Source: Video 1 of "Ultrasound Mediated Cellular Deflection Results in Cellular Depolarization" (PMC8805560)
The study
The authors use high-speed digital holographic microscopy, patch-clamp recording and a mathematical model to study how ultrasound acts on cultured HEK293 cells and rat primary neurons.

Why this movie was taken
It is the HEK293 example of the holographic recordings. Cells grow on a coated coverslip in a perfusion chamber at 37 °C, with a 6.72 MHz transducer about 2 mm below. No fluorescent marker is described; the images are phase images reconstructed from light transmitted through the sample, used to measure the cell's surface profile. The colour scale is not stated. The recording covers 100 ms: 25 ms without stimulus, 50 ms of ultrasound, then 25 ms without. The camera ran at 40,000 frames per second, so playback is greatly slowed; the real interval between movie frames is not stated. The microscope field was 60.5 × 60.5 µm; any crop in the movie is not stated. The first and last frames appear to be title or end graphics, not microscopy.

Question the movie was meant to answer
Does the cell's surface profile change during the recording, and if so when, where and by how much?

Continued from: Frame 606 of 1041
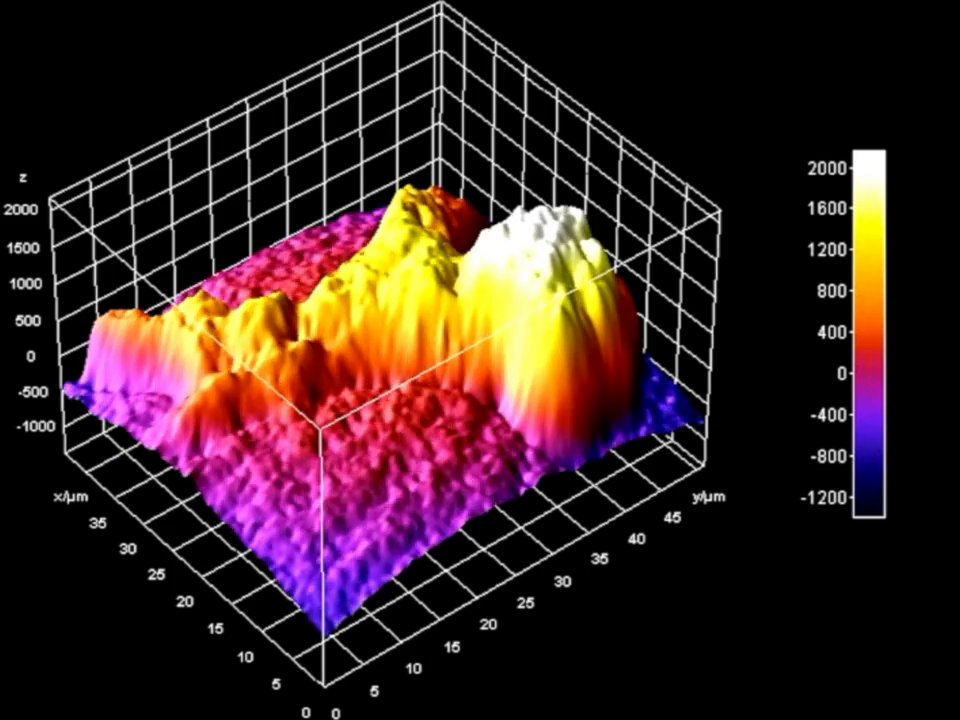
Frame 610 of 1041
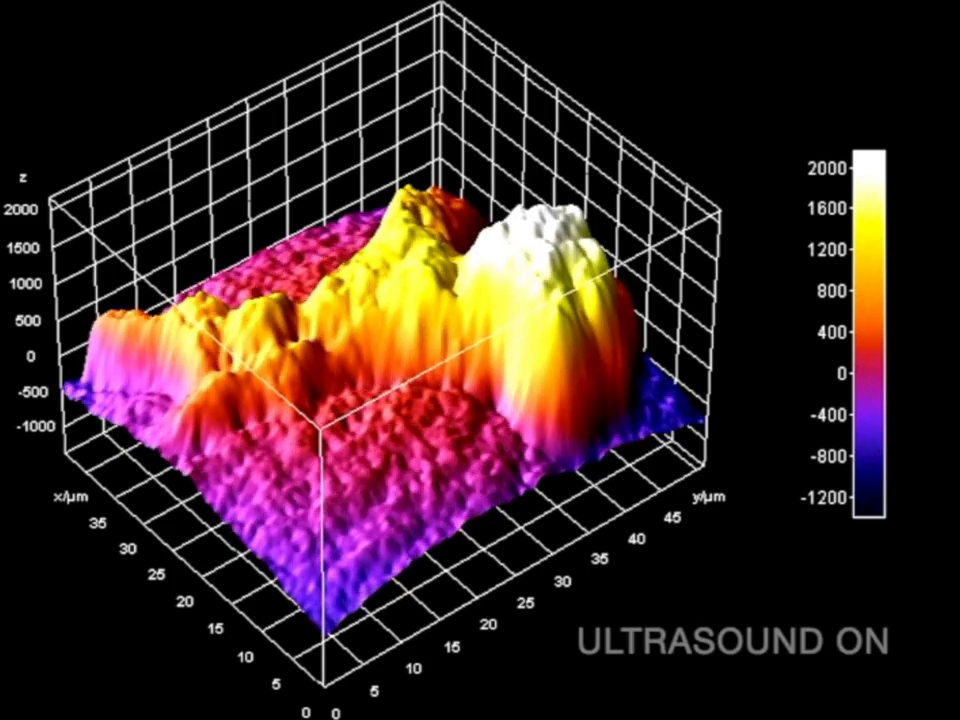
The tall dome now begins to move as the "ultrasound on" label fades in. Its summit lifts to roughly 30 scale units above the resting line by the end of this short interval, about ten times its baseline flicker, while the ridge summit stays level. The start is gentle and close to the label, so movement and labelled stimulus coincide to within a millisecond or two at the assumed rate.

About 27 ms of recording has played since the surface came alive, in fair agreement with the scheduled 25 ms rest. Pressure crosses the 2 mm from the transducer in about 1.3 µs, so radiation force should act at once. A climb that takes a few frames rather than one probably reflects viscous drag in cortex and cytoplasm, or streaming and coverslip flexing that build over milliseconds. Phase cannot yet say whether the membrane itself has risen or the optical path through the dome has changed.

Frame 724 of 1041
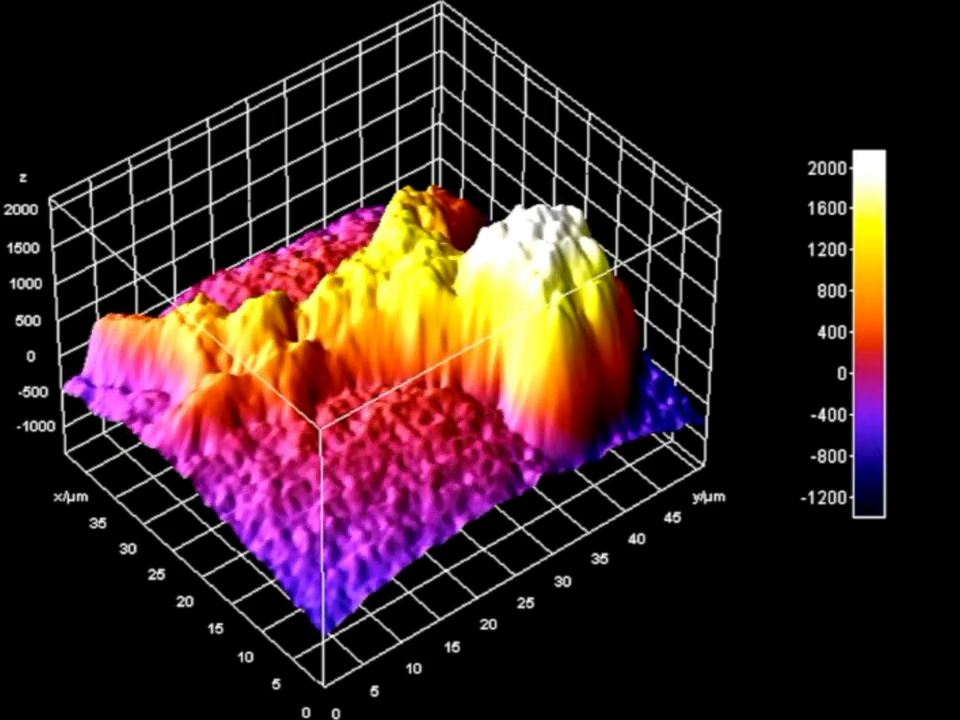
The HEK293 surface deflects during the labelled stimulus, most clearly on the tall dome. Its summit swells and sinks back about four times, near frames 613, 639, 665 and 689-697, rising roughly 50-80 scale units on average and more than 100 in places. At each swell the summit also leans toward the saddle and the steep outer shoulder draws in. The dome therefore changes shape as well as height, as cortex and cytoplasm of nearly constant volume might, although phase does not measure volume.

The swells come about 26 frames apart, roughly 7 ms at the assumed rate. That is far slower than the sound, so it may be streaming, coverslip flexing or a soft-body resonance; a faster vibration sampled at intervals could also look like this.

The ridge summit moves little, but the knobbly end sinks some 70-80 units, ripples cross the near ground, and a dip of over 100 units travels along the far ground. Background phase is therefore changing too, and the dome's motion cannot all be credited to its membrane.

The label fades by about frame 695, and the dome settles by frame 711 at about 20 units above rest.

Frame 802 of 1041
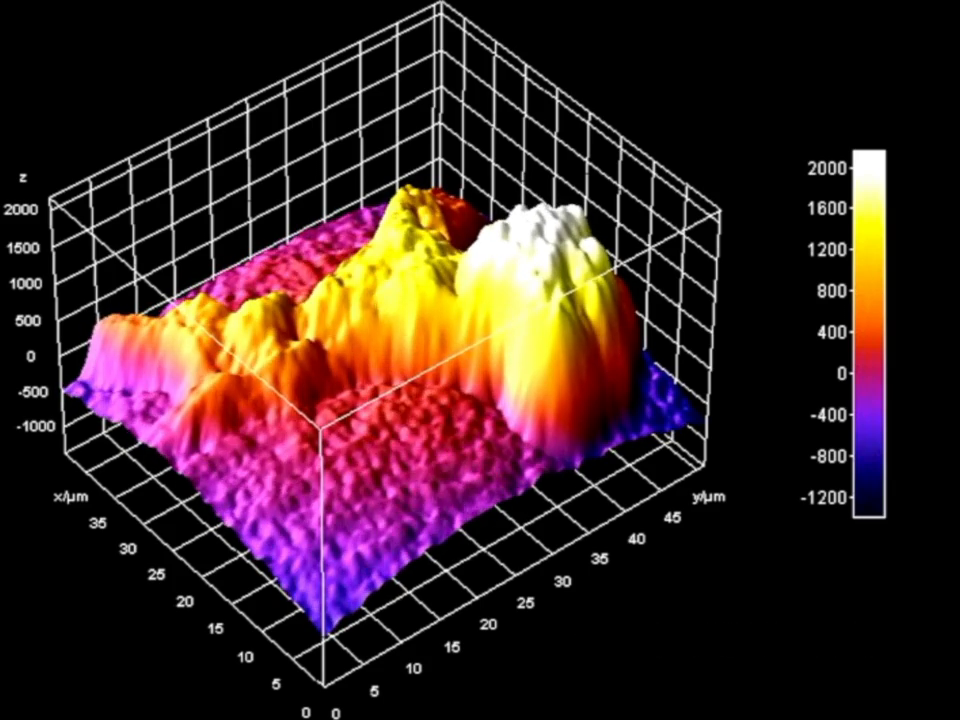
The HEK293 dome has stopped swelling but does not return fully: its summit stays about 20 scale units above the resting line throughout this interval, with no further decline. A slow viscoelastic component in cortex and cytoplasm could leave such an offset, as could a lasting change in refractive index, focus or background phase.

The background is also still changing. The dip along the far ground recovers by about frame 745, then shallower dips follow. The knobbly end of the ridge stays some 30-60 units low and keeps rocking, and the near-ground granules drift further from their baseline pattern. A purely cellular explanation of the dome's offset is therefore unsafe. No offset label confirms when sound ended.

The electrical effect may still be small. If heights are in nanometres, raising a smooth dome of this size by 100 nm would add at most about 1% to its upper surface. Even if that were all bilayer stretch, fixed charge would give a passive depolarization of about a millivolt or less; model bilayers under radiation force likewise changed area and capacitance by under 1% (PMC3806737). A larger voltage change would probably need repeated deflection, or channels that amplify it.

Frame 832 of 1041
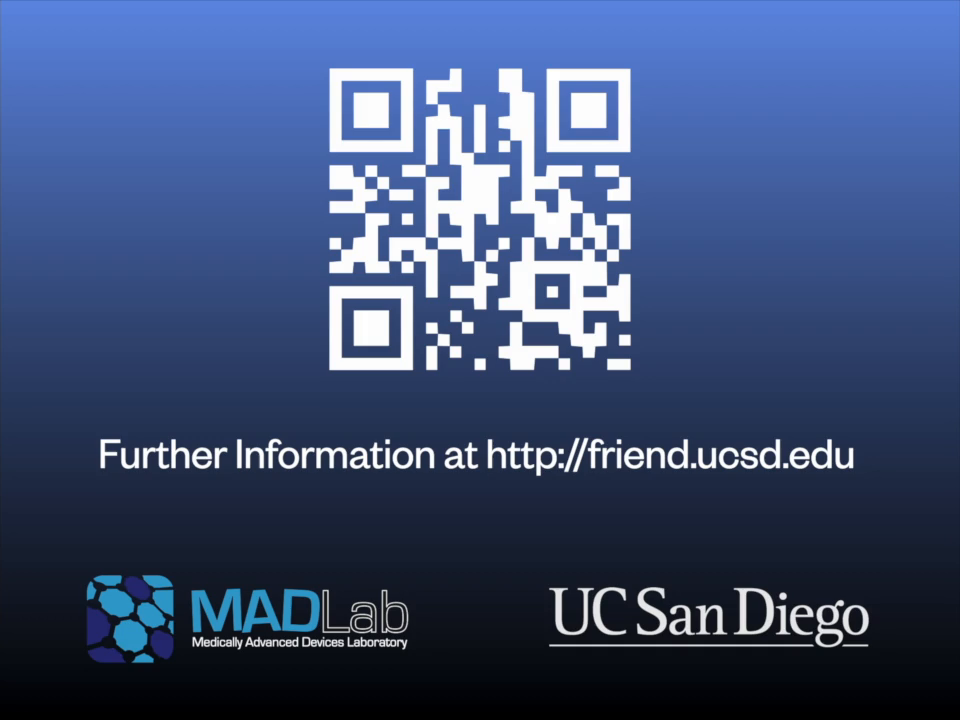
The HEK293 dome shows no further relaxation before the recording stops. Its summit is still about 20 scale units above the resting line in the last live frame, near frame 803; the surface is then held as a still image until the end card, so the steadiness just before the card says nothing about the cells.

The ending also affects timing. The live recording lasts about 300 frames. If that is the full 100 ms, each frame spans 0.33 ms, and the dome started moving at about 34 ms and quieted at about 66 ms. If each spans 0.25-0.27 ms, motion started at about 25-27 ms, as scheduled, but quieted near 50-53 ms and the clip was cut at about 75-80 ms. Neither fits a 25-75 ms stimulus at both ends, so the order of events is firmer than their times.

The movie therefore does show a surface response: a pulsing rise of the dome with partial recovery. It does not show how much of that phase change is membrane displacement.

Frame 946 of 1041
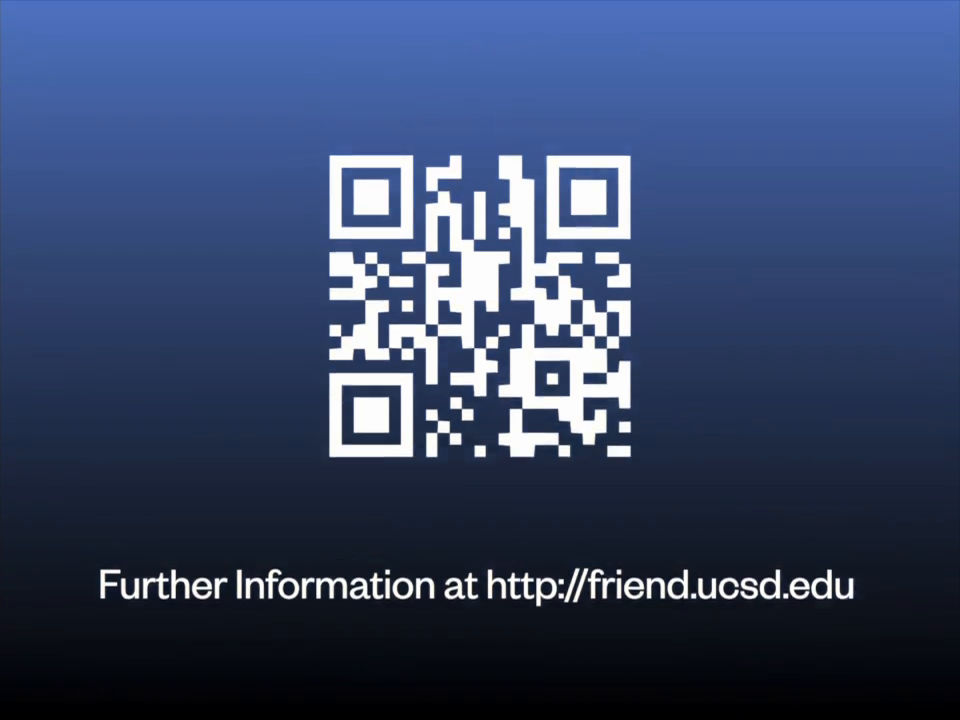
The HEK293 cells are no longer shown: only end-card graphics move or fade here, so this interval adds nothing about their membrane, cortex or recovery.

The recovery already seen is worth interpreting. After its last swell the dome fell most of the way back within about 12 frames, or 3-4 ms at 0.25-0.33 ms per frame, and then stayed slightly high to the end. A quick fall followed by a plateau is what a soft viscoelastic body might do: stretched cortex recoils, while displaced cytoplasm or slipped adhesions return more slowly. The fall followed the fading of the label, which suggests that the driving force had ended or weakened, although no offset label states this.

The plateau is only a possible cell response, because the ground and the ridge's knobbly end also failed to return exactly to their earlier state. Drift of background phase would give the same offset without any lasting deformation.

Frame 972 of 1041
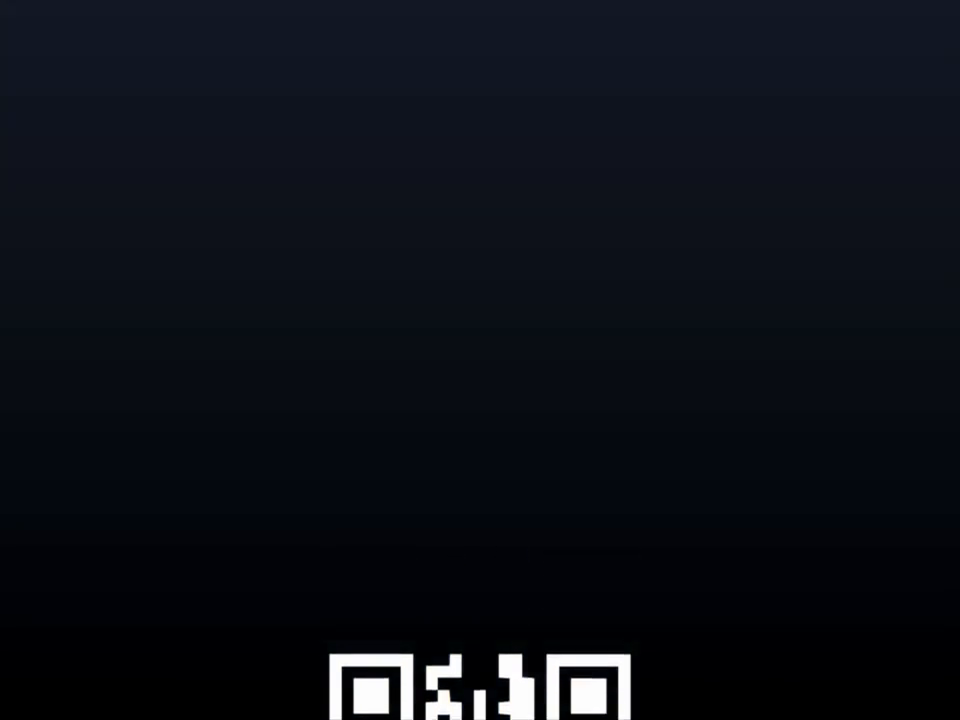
The HEK293 cells remain off screen while the end card slides away and darkens, so this interval adds nothing about their membrane, cortex or recovery.

The timing of the earlier response can be stated more carefully. The dome's rise began only a frame or two before the "ultrasound on" label could be seen, so the label lagged little, if at all, and the frames before about 605 are a real baseline. Duration is the problem: the label lasted about 87 frames and the swelling about 100, a third of the 300 live frames, whereas the stated stimulus fills half the recording. Either the clip does not run at one uniform rate or is incomplete, or the dome quieted before the sound stopped, as it could if a starting transient died away under steady load.

These readings give different mechanics, an end-of-stimulus recoil or an adaptation, and the movie cannot choose between them.

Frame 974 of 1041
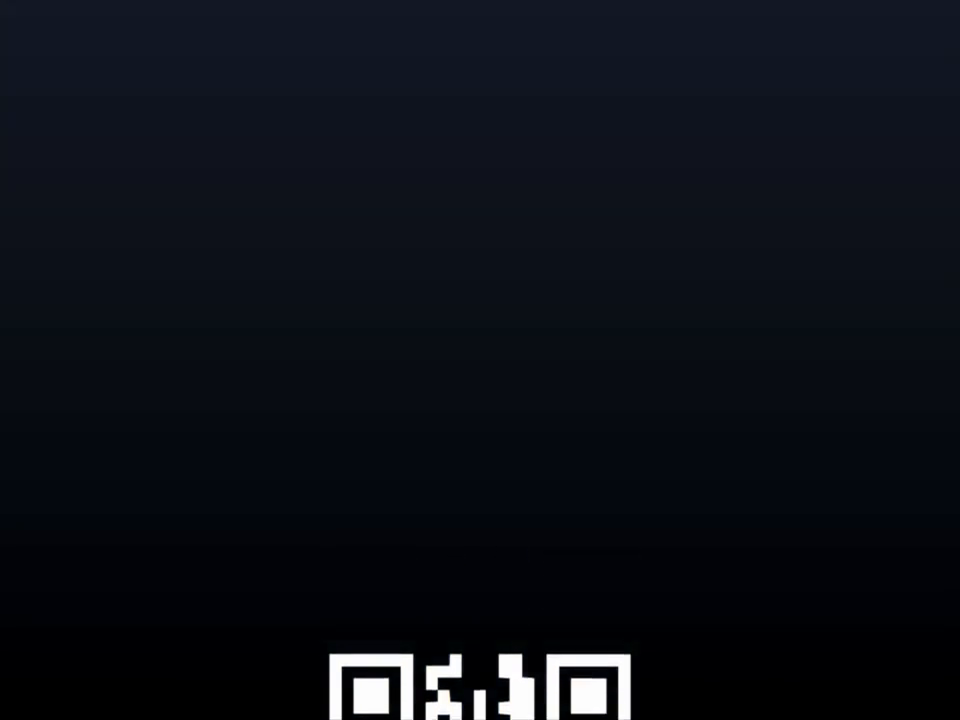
The HEK293 cells remain out of view, so this interval shows nothing of their membrane, cortex or recovery. Only the end graphic and its darkening background are on screen, and neither should be read as a change in phase or cell height.

Two limits on the response already seen are worth stating. The movie appears to show only about one camera frame in ten or so, so the four slow swells of the dome could be a true motion near 115-150 Hz or a faster vibration sampled too sparsely. The ground around the cells also changed, partly in step with the dome and partly later. A push on membrane and cortex, flexing of the coverslip and a shift in the medium or background phase could all contribute. Height at every camera frame, with nearby bare ground subtracted, would be needed to isolate the cell's own share.

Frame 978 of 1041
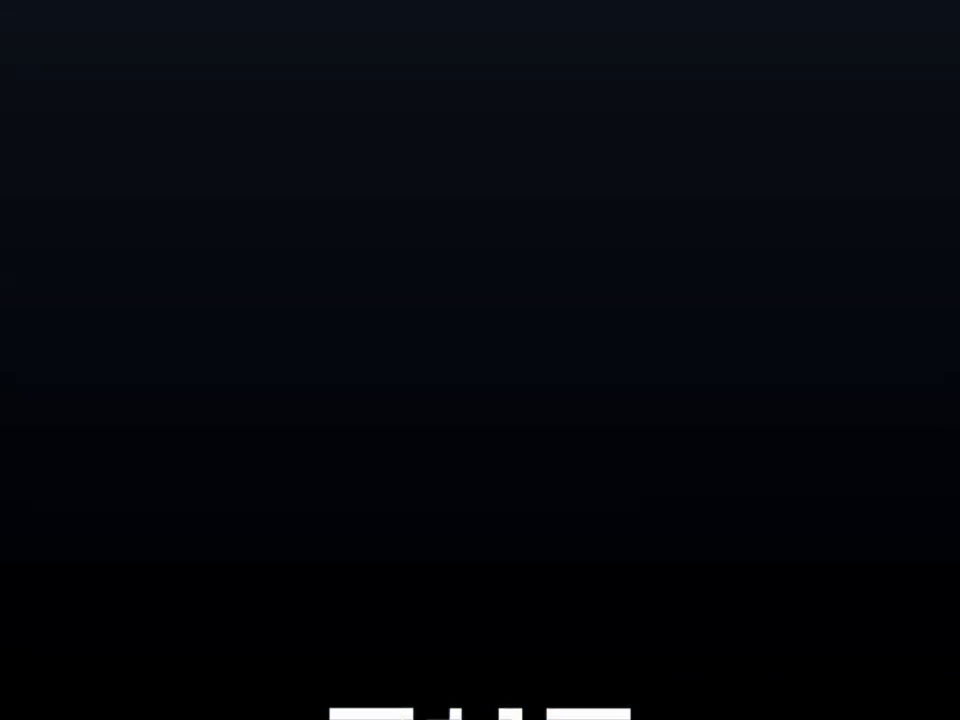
The HEK293 cells stay out of view while the last of the end graphic slides away over a darkening background, so this interval adds nothing about their membrane, cortex or recovery. The fade is animation and should not be read as a loss of phase or cell height.

The cells will probably not be seen again, which leaves their later fate open. The recording is long enough to show an elastic swelling and recoil but far too short for cortical actin remodelling, adhesion changes or slow swelling, which generally take seconds to minutes. The dome's pulsing rise and partial return therefore look like a passive, mostly reversible mechanical response, if they are membrane motion at all. Whether the small remaining offset would have faded, and whether the cells changed electrically, was not recorded here.

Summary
Cultured HEK293 cells grip a coverslip through adhesions, while the membrane and actin cortex enclose soft cytoplasm and a stiffer nucleus. Ultrasound could push this surface through radiation force, streaming or coverslip flexing; elastic resistance, viscous drag and nearly constant volume should limit the movement.

Frames before about 448 show titles and apparatus. The surface appears around frame 462: a tall dome joined by a raised saddle to a lower, knobbly ridge, probably two touching cells. It is a held image until about frame 503, then live until about 803, then held again until the end card. From 504 to about 604 cells and ground are steady. As the "ultrasound on" label fades in (about 608), the dome starts to rise; it swells about four times until roughly frame 703, then settles by 711 slightly above its resting line. The label is gone by about 695. The ridge summit moves little, while its knobbly end sinks and rocks, ripples cross the near ground, and a dip travels along the far ground from about 630 to 745.

The stated schedule is rest to 25 ms, ultrasound to 75 ms, then rest to 100 ms. The 300 live frames do not match it at both ends. At 0.33 ms per frame the movement spans about 34-66 ms; at 0.25-0.27 ms, about 25-53 ms, with the clip cut at 75-80 ms. In the companion neuron movie 400 live frames fit the schedule at 0.25 ms each.

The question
Yes, the profile changes. When: from about frame 605, within a few frames of the label, with swells near 613, 639, 665 and 689-697 (about 26 frames, or 6.5-9 ms, apart) and a fall after 699. Where: chiefly the dome, whose summit rises and leans toward the saddle while its outer shoulder draws in. By how much: about 50-80 scale units averaged over the summit, and over 100 in places, against a baseline flicker of about 3; about 20 units remain to the last live frame. If the scale is in nanometres, these are tens of nanometres to somewhat over 100 nm. The amounts are read from a perspective plot and are approximate. Nearby and distant ground also changed, so background phase, medium or coverslip may account for part of it. There is no unstimulated control recording, and depolarization was not recorded.

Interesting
1. The dome pulses instead of stepping up and staying up. Model bilayers ring at about 1 kHz when radiation force starts and stops, and the ringing decays within milliseconds (PMC3806737); here the swells are slower and keep their size until they end together. Resonance, streaming, coverslip flexing or sparse sampling of a faster vibration are possible. The pulsing is clear, its cause is a guess. Showing every camera frame, and recording a bare coverslip under the same sound, would test it.

2. The tall dome responds far more than the neighbouring ridge summit. It may be a less spread cell with different cortical tension, or simply lie where the disturbance is strongest. The difference is clear, the reason is not. Atomic force microscopy and actin labelling before ultrasound, then recording after moving the cells within the sound field, would test it. If these are two cells, gap junctions could also share voltage: HEK293 cells have endogenous Cx43 and Cx45 (PMC11346430), though coupling here is unknown.

3. The dome ends about 20 units high, while a dip crosses the far ground well after the dome starts to move. A lasting cell deformation, slow viscoelastic recovery or drifting background phase could explain the offset. It is clear but small. Longer recovery, subtraction of bare ground and separate measurement of refractive index would distinguish these.

